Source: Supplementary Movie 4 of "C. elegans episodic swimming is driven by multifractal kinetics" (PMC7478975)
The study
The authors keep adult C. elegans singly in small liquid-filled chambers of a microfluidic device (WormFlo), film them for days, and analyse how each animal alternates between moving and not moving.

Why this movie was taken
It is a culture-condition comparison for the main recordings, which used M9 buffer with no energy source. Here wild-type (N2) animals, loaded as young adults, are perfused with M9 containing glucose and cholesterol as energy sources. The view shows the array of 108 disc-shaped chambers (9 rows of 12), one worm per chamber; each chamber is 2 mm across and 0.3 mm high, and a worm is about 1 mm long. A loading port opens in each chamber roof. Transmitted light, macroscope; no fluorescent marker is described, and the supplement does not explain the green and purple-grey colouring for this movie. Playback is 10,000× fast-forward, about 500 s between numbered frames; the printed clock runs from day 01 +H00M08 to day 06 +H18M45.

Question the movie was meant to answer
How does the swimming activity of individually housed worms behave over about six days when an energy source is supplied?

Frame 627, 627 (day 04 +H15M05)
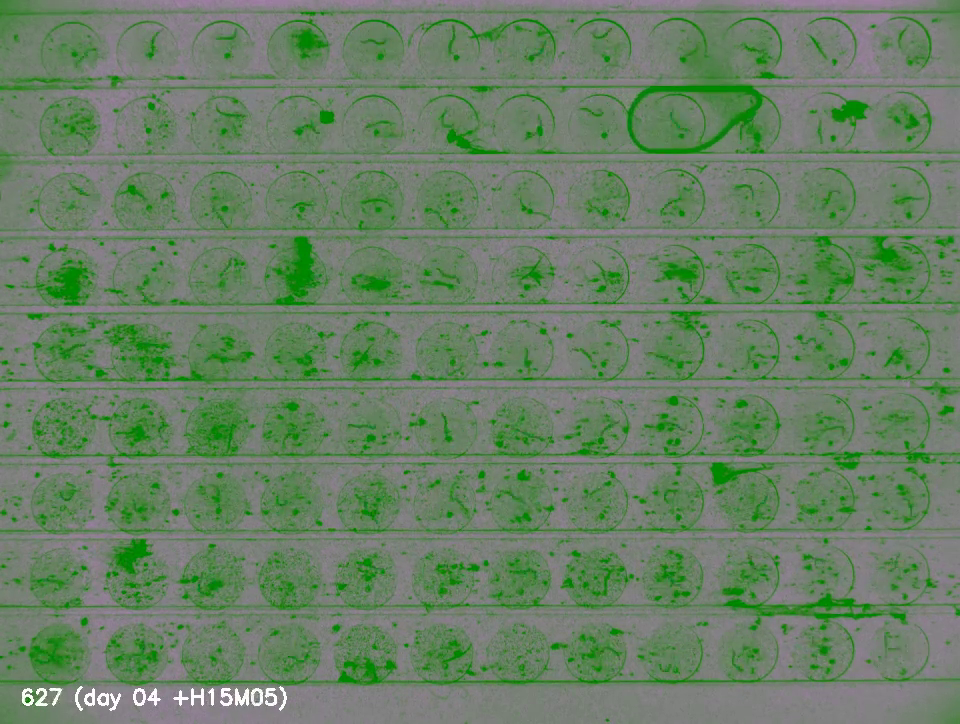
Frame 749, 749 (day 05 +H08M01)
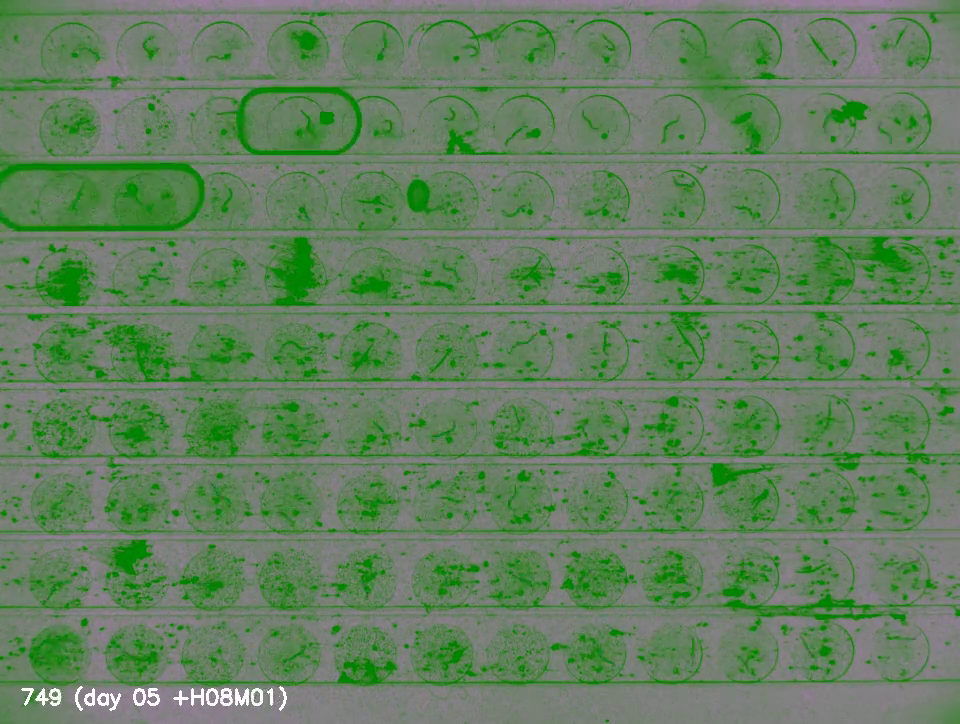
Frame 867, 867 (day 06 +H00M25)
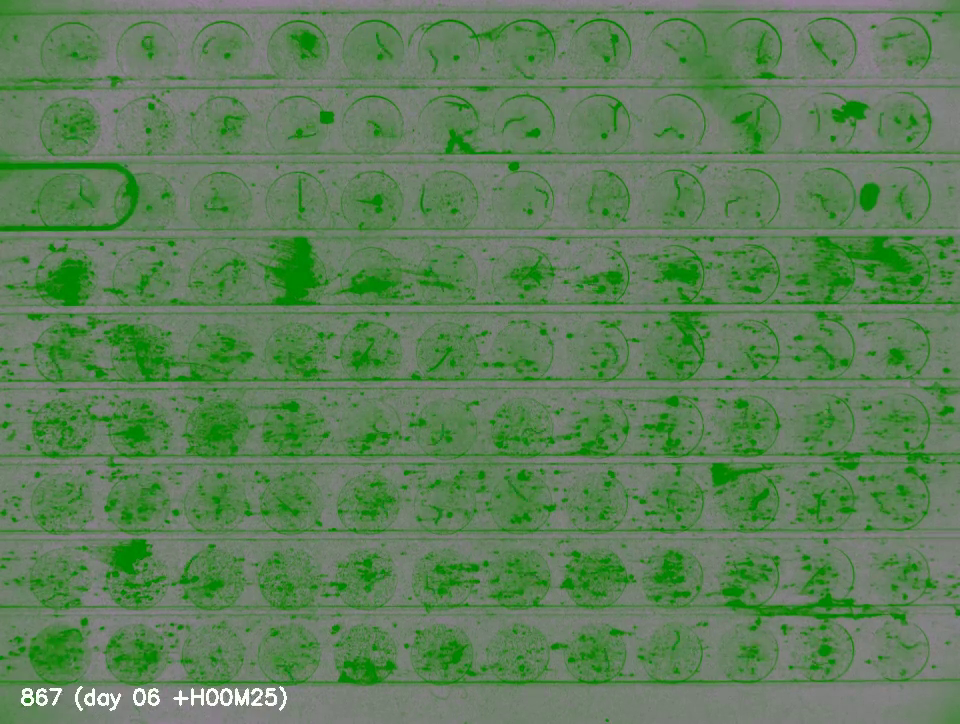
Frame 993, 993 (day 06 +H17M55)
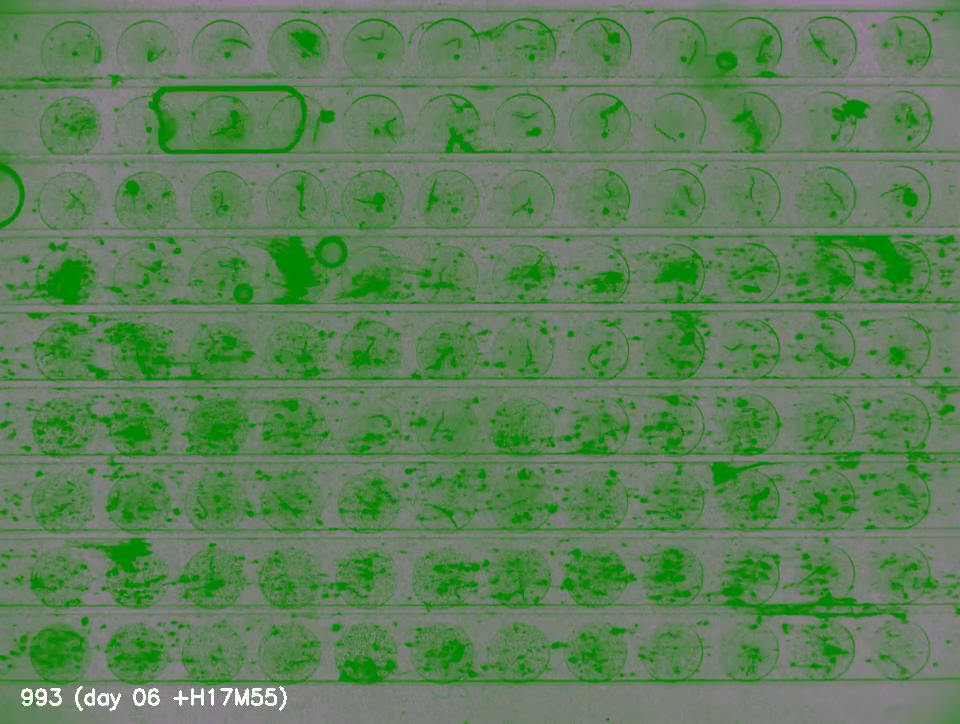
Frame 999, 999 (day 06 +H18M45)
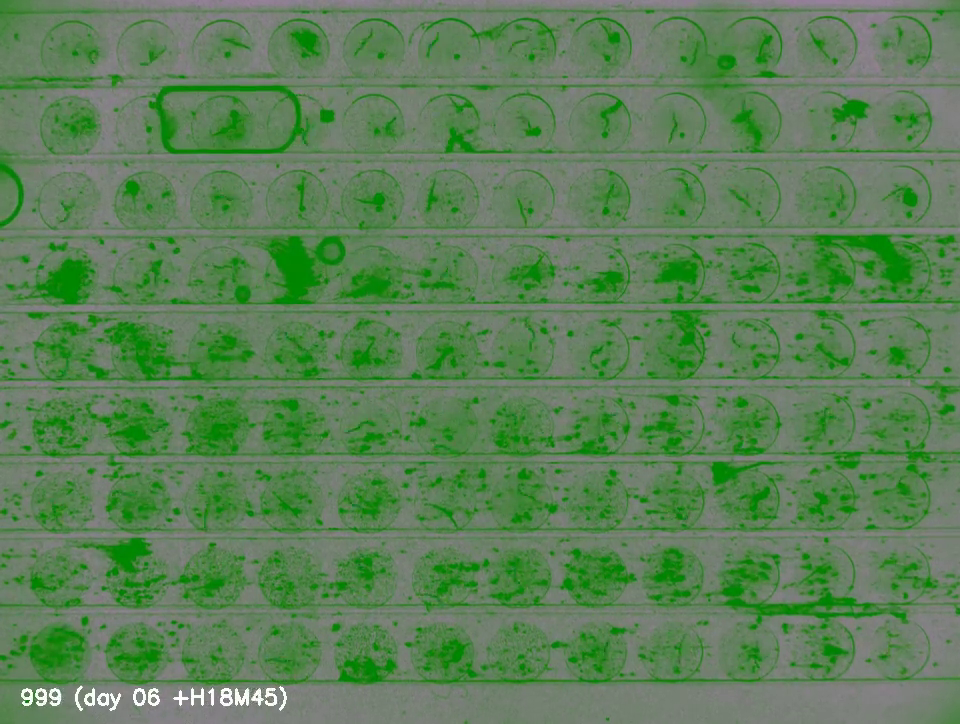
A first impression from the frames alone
A worm-like body seems held at one end by a dark bar while the rest still changes shape. Between frames 749 and 867 a thick dark bar appears at the upper edge of this chamber, joined to a slender worm-like body. In later samples the bar stays in about the same place and thickens. The thin part runs vertically (867), obliquely (884, 913), then in an S-bend (941 to 999). The notes count this as material growing on an immobile body, but the changing free part suggests a living worm tethered by one end in a deposit or biofilm. If so, some 'still' animals have intact motor drive but lost mobility, and whole-body displacement would undercount activity. A dead body swung by flow is the main alternative.

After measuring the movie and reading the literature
Worm anchored at wall stops swimming, overgrown later
One worm (1 of 108 chambers followed closely) that had been swimming freely became fixed by one end to its chamber wall within about 17 minutes, then lay still in most samples for a day while dark material thickened along it; whether its few later shifts were those of a dead, dying or resting animal could not be tested.

Whether this worm was dead or only still cannot be tested: samples are 1000 s apart and there is no video-rate record, and the dark material was not identified. What follows concerns one chamber.

The first reader saw a worm-like body fixed by one end to a dark bar while the rest changed shape, and proposed a living worm with intact motor drive. The sight is confirmed; the intact drive is not supported.

The worm in row 2, chamber 8 swims freely until frame 825, changing in 98% of 62 intervals. By 827 it lies in a Y shape joined to a dark wall spot absent one sample earlier. Anchoring and stopping therefore happened within about 17 minutes. A bar that appears so quickly may be a folded end, caught debris or burst tissue instead of growth; the pictures do not decide.

Afterwards 68 of 85 intervals show no change above threshold, against none in six moving neighbours. Three of the other 17 are a bubble edge. The rest are mainly a 55-degree swing over 3.6 hours (871-897), then a kink and a tip drop. A tethered swimmer should differ in almost every sample. Drift is too small to matter, and the bubble crossing at 881-883 comes after the swing has begun.

Meanwhile the dark area grows from 61 to about 150 pixels. Dark material increases across the glucose movie and not in the plain-M9 movie, one movie each, which fits microbial growth without proving it.

Some results go against a passive body. Ten of 11 non-bubble intervals in the swing show change. Five of seven other still bodies shift in only 0-8% of intervals; two are similar to this one, at 14% and 21%, and an eighth, disturbed by a bubble, reaches 35%. In r1c8 a worm bearing a dark mass keeps changing posture for a day or so before stopping, so it may have been alive. The clearest support for slow pivoting of a still body is one chamber, r3c2.

I favour a dead or dying animal, anchored and re-settling (about 65%), with a live but quiescent or weak worm next (about 25%).

The paper shows sustained activity in this medium (Fig S5A) and the passages read do not mention anchoring or deposits. Its measure counts changed pixels, so a thrashing free part would be counted. The nearest opened paper reports bacterial tail-adhesion of swimming worms, followed by death; what is left here is one unexplained case at a wall, of low general interest.

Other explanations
(a) Living tethered worm with intact swimming drive: predicts a new posture in nearly every sample; 68 of 85 intervals have none. About 5%. (b) Living but quiescent or weak worm making rare slow movements: fits the stop on capture, 10 of 11 non-bubble intervals changing during 871-899, the new kink, and r1c8 changing posture with a mass attached. The needed test (video rate) cannot be run here. About 25%. (c) Dead body moved by bubbles or flow: a bubble crosses at 881-883 and another in row 3 lets go between 879 and 881, but the swing begins at 871 and goes on to 897, so bubbles alone fail; unseen flow change is untested. Part of the best explanation. (d) Bar and body are two separate objects: they appear joined in the same interval and turn at the bar's inner end; about 3%. (e) The first bar is a folded body end, caught debris or burst tissue instead of a deposit: open, since it appeared within 1000 s; concerns only how anchoring began. (f) Drift: excluded for the main events. H265 compression could hide faint motion, so 'no change' means none above threshold.

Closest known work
Nearest: PMC3898767 (opened): Leucobacter Verde1 sticks swimming C. elegans together by their tails in liquid within minutes; trapped adults are immobilised and die, with bacterial growth. Same: swimming worm, held by one end, stop, later growth. Differs: worm-to-worm stars with a known bacterium; here one worm on a wall, agent unidentified. Left as new: only a single unexplained case at a chamber wall in glucose medium. PMC12205622 (opened): worms caught by Arthrobotrys struggle and become quiescent within about 15-20 min; similar time scale, but fungal traps on agar. PMC5863043 (opened): transient body shortening at death; could fit the short body at 829-837 and longer one later, not tested. Not opened, abstract only: PMC2727005 (Yersinia biofilm on cuticle), PMC7660079 (hardly moving worms and automated death scoring).

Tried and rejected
Connected-component tip tracking, rejected for jumping to specks; replaced by angle at fixed radii. Bubbles as sole cause of the swing, rejected on timing. Camera drift, rejected. 'Any deposit catches worms': in 1 of 1 chamber checked (r2c7) the worm swims around a dark deposit to the end. r3c12 (35% of intervals changing) is reported but not used, because a bubble and a displaced dark mass dominate it. r1c8 was first used as support for passive pivoting; on re-check it is ambiguous and was moved to evidence against.

